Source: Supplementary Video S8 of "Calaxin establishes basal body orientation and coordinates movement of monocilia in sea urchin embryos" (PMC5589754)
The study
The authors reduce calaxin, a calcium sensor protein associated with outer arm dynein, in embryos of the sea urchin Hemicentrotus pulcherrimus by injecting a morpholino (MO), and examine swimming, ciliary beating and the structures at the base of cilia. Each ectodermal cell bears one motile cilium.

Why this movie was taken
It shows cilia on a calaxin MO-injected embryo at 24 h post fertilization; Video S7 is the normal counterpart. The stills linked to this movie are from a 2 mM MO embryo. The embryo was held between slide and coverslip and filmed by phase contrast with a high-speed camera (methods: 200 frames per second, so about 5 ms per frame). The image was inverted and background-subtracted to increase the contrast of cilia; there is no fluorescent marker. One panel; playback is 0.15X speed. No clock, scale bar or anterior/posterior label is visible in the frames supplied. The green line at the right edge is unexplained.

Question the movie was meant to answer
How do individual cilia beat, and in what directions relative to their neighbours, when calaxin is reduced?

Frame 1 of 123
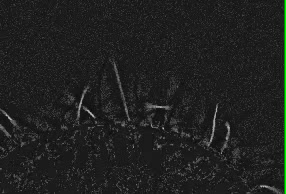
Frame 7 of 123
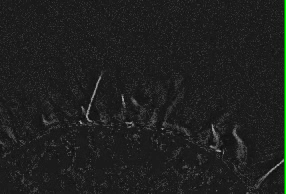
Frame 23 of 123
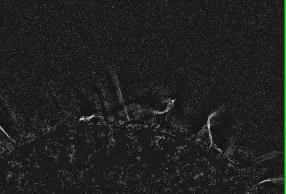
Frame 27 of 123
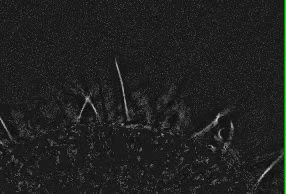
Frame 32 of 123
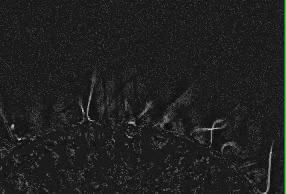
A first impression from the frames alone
Two adjacent monocilia beat in nearly opposite directions for the whole movie, each with a well-formed stroke. Seen: the two shafts rise toward each other, cross, stand upright and part as mirror images (frames 14-18, 27-32, 39-46, 95-98, 105-112, 116-123), and their basal bends have opposite curvature. The opposition survives a full slip in relative phase, so phase lag alone cannot explain it. Established: beat direction follows axoneme and basal body orientation, and calaxin is known as a regulator of outer arm dynein, which does not by itself predict a roughly 180 degree difference in axis. Inference: with calaxin reduced, orientation at the cilium base may fail while the bending machinery stays competent. The opposed strokes would partly cancel as propulsion.

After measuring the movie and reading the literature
Neighbouring cilia on a calaxin-depleted embryo beat opposite ways
In one sea urchin embryo with little calaxin, two cilia about 7 micrometres apart sweep in opposite directions, as seen in projection, for about ten beats each; this is one clear example of the scrambled beat directions that the source paper already reports and counts.

What is not shown comes first: the basal bodies of these cells were not imaged, the true angle cannot be read from one plane, and this is one measured pair in one morphant embryo.

Sea urchin ectoderm cells each carry one motile cilium, and at 24 h the lateral cilia normally beat from anterior to posterior. The pair picked out by the first reader is real. The bases are about 7 um apart. The right cilium swings its straight shaft rightward and then recoils its base to the left; the left one does the mirror image. With equal wide windows at 5-11 px from the base, the left cilium stays right-leaning (median 74 degrees) and the right one left-leaning (median 118); closer to the base the right track fails. Shaft steps agree clearly for the right cilium (27 of 36) and weakly for the left (20 of 32).

The phase argument holds. The left cilium beats every 11.7 frames and the right every 12.7, so the left gains one full cycle. Base angles go from anticorrelated to correlated and back (-0.71, +0.61, -0.60) while each keeps its stroke direction, so a lag between similarly oriented cilia cannot explain it.

By eye, normal 24 h movies S7 and S4 show a common direction and no such pair. S8 probably holds a second pair.

The explanation is the paper's own. It reports random directions citing this movie, counts reversed and other directions against dose (Fig. 3E), shows that calaxin mRNA restores anterior-to-posterior beating from about 50 to 89% (Fig. S4B), and shows scattered basal structures (Fig. 4B). Fig. 3D is frames 1, 3, 5, 7 and 9 of S8 turned by 90 degrees, with this pair visible but unmarked. That match supplies the axis: the right cilium beats the normal way and the left is reversed. Misorientation at the left base is therefore inferred. The bending machinery is only partly intact, since morphants have a narrower stroke and weaker curvature, and the authors argue that altered beating comes first.

The pair coincides for four beats, slips one cycle, then nearly coincides again, recalling Chlamydomonas slips. Independent oscillators explain this well enough (p 0.12-0.24), so coupling is not claimed. Longer recordings of opposed pairs, scored from above, would decide it.

Verdict: a correct observation and a vivid example of a published result.

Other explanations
1. Phase lag between two cilia with the same stroke: about 2%. Against: L gains a whole cycle while bend side and stroke direction stay opposite.

2. Oblique beat planes: about 40% that the true angle differs from 180 deg by more than 45 deg. For: L appears shorter than R; one focal plane. This weakens '180 degrees', not the opposed in-plane strokes, and is compatible with the main explanation. Test needed: view from above; cannot be run here.

3. Delayed maturation or unspecific MO damage rather than loss of calaxin: about 15%. For: normal 14 hpf embryos have mixed directions (Fig. 1C); gut formation fails in morphants and is not rescued. Against: calaxin mRNA restores A-P beating from about 50 to 89% (Fig. S4B), although swimming velocity recovers only slightly (Fig. S4A).

4. Compression or two focal depths: about 5%. Against: both cilia are sharp and rooted on the same outline; S7 shows no such pair.

5. Processing artefact: <1%. Shafts are continuous between frames and the embryo does not move.

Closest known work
PMC5589754 (source, opened): nearest. Same phenomenon at population level, same movie, and this pair in Fig. 3D. Left over as new: naming the pair and following its relative phase through one slip.

PMC11393834 (opened, keyword passages): review; basal foot in sea urchin ectoderm points in the stroke direction (citing Anstrom 1992). No opposed pair in the passages read.

PMC3973360 (opened, passages): opposed Chlamydomonas flagella lock, then slip with one about 30% faster. Similar timing, but two flagella of one cell and thousands of beats.

PMC4113993, PMC7616080 (abstracts in search only): hydrodynamic locking of separate Volvox cells; antiphase locking in ptx1.

PMC6586612, PMC4204823 (abstracts in search only): mouse calaxin null with abnormal motility; Spag6 null with disordered beat and basal feet.

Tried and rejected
First R tracking jumped between cilia; redone with tighter limits, agreeing with hand-read events. Wide-window tracking held at radius 5-11 px but failed for R at 4-8 px. Arc-unwrapped motion energy gave no reliable sign in control S7, so no automatic control comparison exists. Shaft steps mixed for L. Phase locking not significant. Spectral period of the right-hand pair (28 frames) not trusted. A top-height count in a check could not separate L from R, so foreshortening stays an impression by eye.

